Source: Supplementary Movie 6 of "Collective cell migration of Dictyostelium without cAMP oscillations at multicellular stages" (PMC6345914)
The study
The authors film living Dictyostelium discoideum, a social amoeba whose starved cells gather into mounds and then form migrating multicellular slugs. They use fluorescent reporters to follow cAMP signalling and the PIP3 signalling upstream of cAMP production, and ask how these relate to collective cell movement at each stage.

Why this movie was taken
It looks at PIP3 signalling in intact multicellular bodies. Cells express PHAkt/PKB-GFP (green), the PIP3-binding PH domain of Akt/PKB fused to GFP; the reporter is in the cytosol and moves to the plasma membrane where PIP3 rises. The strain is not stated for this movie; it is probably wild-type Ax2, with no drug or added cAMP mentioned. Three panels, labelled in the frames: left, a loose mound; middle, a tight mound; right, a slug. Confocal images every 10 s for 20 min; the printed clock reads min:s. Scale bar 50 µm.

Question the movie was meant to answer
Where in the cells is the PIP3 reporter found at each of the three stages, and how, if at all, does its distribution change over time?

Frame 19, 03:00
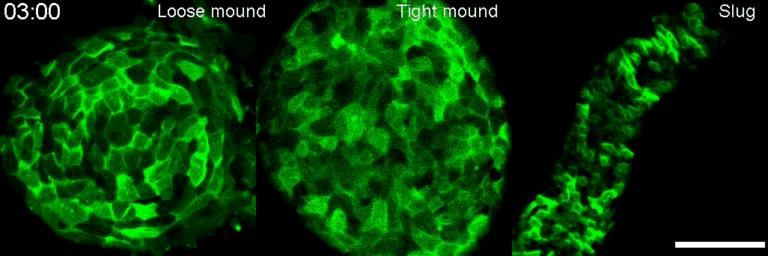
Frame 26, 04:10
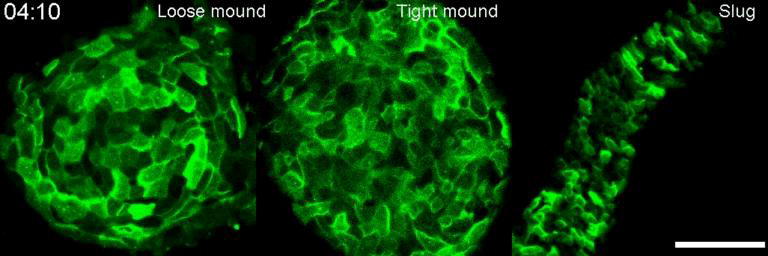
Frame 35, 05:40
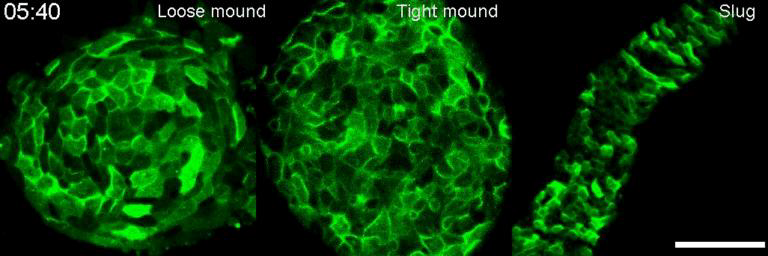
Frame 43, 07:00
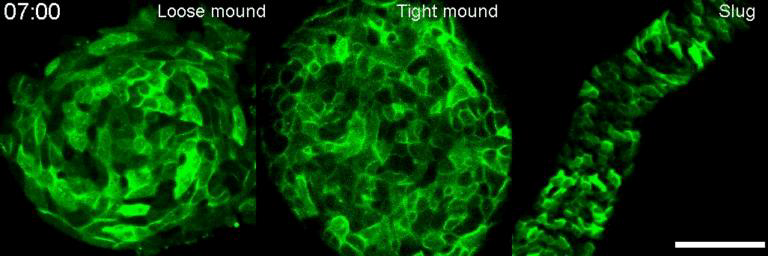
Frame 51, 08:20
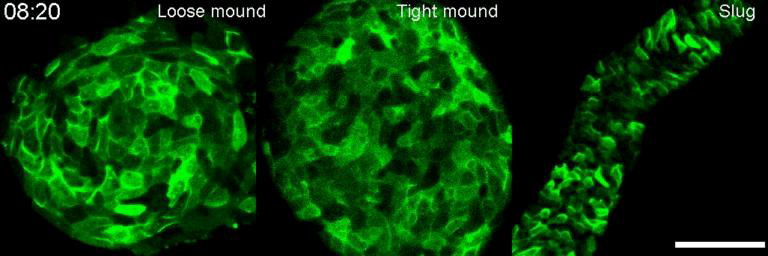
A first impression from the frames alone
Slow, nearly synchronous blinking of membrane PIP3 with a long on-phase and a short off-phase. Seen: PHAkt/PKB-GFP leaves membranes across nearly the whole tight mound around 03:10, 08:40, 13:50 and 19:00-19:10. It is back by about 04:10, 09:30, 15:00 and 20:00, and membrane arcs persist for minutes in between. Established: PIP3 responses to cAMP pulses in aggregating cells are usually brief peaks followed by adaptation. Inference: the duty cycle looks inverted. PIP3 is the default state and its loss is the event, so a periodic inhibitory or PTEN-activating input, or cAMP falling away between long pulses, could be gating a sustained contact- or polarity-driven signal. No rotating front is visible, unlike the loose mound.

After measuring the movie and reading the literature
Tight mound loses its membrane signal together
In one compact mound of social amoebae, the membrane lipid signal PIP3 fades for about a minute and a half across nearly the whole imaged slice every five minutes and then stays on for minutes, which is the rhythm the paper already reports and is most simply the gap between successive cAMP pulses.

What could not be tested comes first. This is one mound in one optical section, with no z-stack and no cAMP or PTEN imaged alongside, so the cause of the blink is inferred, not shown.

Starving Dictyostelium cells gather in response to cAMP pulses relayed from cell to cell; each pulse recruits a PIP3-binding reporter to the membrane. The first reader saw the tight mound lose this membrane signal briefly every five minutes, and proposed that PIP3 is the default and its loss the event.

The blink is real. Membrane contrast dips at 03:10, 08:40, 13:50 and 19:10, each dip 80-90 s wide. In 69 of 72 block-dips the minimum falls within 20 s of the common time, against 0 of 54 at control times; 294 of 514 tracked points dip in all three complete cycles, against 6 of 529 in the loose mound. Cells keep their coarse outlines while their interiors fill, and blur does not reproduce this. A test for vertical movement was indecisive.

The on-phase is long. On-runs reach 120 s in 1055 of 1542 track-cycles, median 170 s, compared with 90 s in the loose mound. Against strong inversion, the per-track on fraction is no different from the loose mound's, and the paper's single-cell trace shows cytosolic peaks of 2-2.5 min, a mild asymmetry.

The rhythm is the authors' own result: periodic translocation in tight mounds at 5.17 min, agreeing with cAMP at 4.70 min. Supplementary Fig 8c plots a cell apparently from this mound, with cytosolic peaks at our first three membrane minima. Whole-mound cAMP also oscillates. The simplest account is that PIP3 returns with each pulse and lapses between pulses. Apparent motion surges 30-60 s after each minimum, as expected if a pulse starts the on-phase, although translocation may inflate it. The two-step return resembles, more slowly, the response of dissociated cells to cAMP.

One measurement sits awkwardly with this. In Fig 1d a cAMP wave takes minutes to cross a tight mound, and Movie 2 has phase coherence 0.51, whereas PIP3 here has 0.95. The section may cut across the wave, or the wave may be faster; the lag test would miss a fast or vertical front.

Nothing shows inhibitory gating or PTEN activation. What remains unreported is a waveform description from one mound. Imaging cAMP and PIP3 together in z-stacks would decide.

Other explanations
1) Periodic inhibitory or PTEN-activating input gating a sustained contact- or polarity-driven signal (about 10%). For: on-phase longer than the dip; slug PIP3 is continuous, unaffected by caffeine, and ascribed to tonic cAMP and/or contacts. Against: period matches cAMP relay; fall (20-80% in 30-50 s) and rise (20-70 s) name no trigger. The required test, PTEN and cAMP imaged together, cannot be run here.
2) cAMP falling between long pulses: this, the first reader's other suggestion, is the best explanation, not an inversion.
3) Focus or vertical movement (about 4%). Against: checks. The plane-shift test was indecisive and z-stacks are absent.
4) Staggered short single-cell pulses making only the population look long. Partly against: on-runs of at least 120 s in 1055 of 1542 track-cycles versus 539 of 1587 in the loose mound. 487 of 1542 do not reach 120 s, and tracking errors limit this.
5) Fast or vertical travelling wave rather than true synchrony: not excluded. Lag maps do not repeat between cycles (r 0.19, 0.00, -0.14), while an added 40 s/100 px gradient gives r of about 0.5 and is recovered. The paper says propagation between cells occurs.

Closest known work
Nearest, opened: PMC6345914 (source): same movie, reporter and rhythm; it does not quantify synchrony or waveform. Opened in part: PMC6478855 (Singer et al. 2019): cAMP FRET oscillations through mounds and slugs, complex in mounds; cAMP not PIP3, and it finds waves in slugs where the source does not. Source reference 29 is cited there for PH-CRAC-GFP being periodic in mounds and non-periodic in slugs: closest PIP3 precedent, not opened and not found by search. From memory only, it is Dormann and colleagues 2002, with translocation lasting as long as cAMP rises: a lead, not a test. PMC9300675 (abstract only): relay-dependent calcium waves vanish at slug formation. PMC6203803 (abstract only): PTEN/PIP3 mutual inhibition in single cells. PMC6410881 could not be opened. Left as new: only the waveform description (near-synchrony, long on-phase, two-step recovery) in one mound.

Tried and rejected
Defocus as sole cause. Duplicate frames and saturation. Consistent slow in-plane front (with added-gradient control). Per-track duty fraction as proof of inversion, dropped because the loose mound gives the same values. On-runs from selected tracks only, replaced by all tracks with a loose-mound comparison. Loose-mound contrast spectrum gave no clear period (9.9 min at the edge of the scan); its track spectrum gave 2.96 min, close to the published 2.89. Movie 2 loose-mound period came out at 4.1 min, not the published 2.47, so that panel does not calibrate the method. Plane-shift correlation: inconclusive.

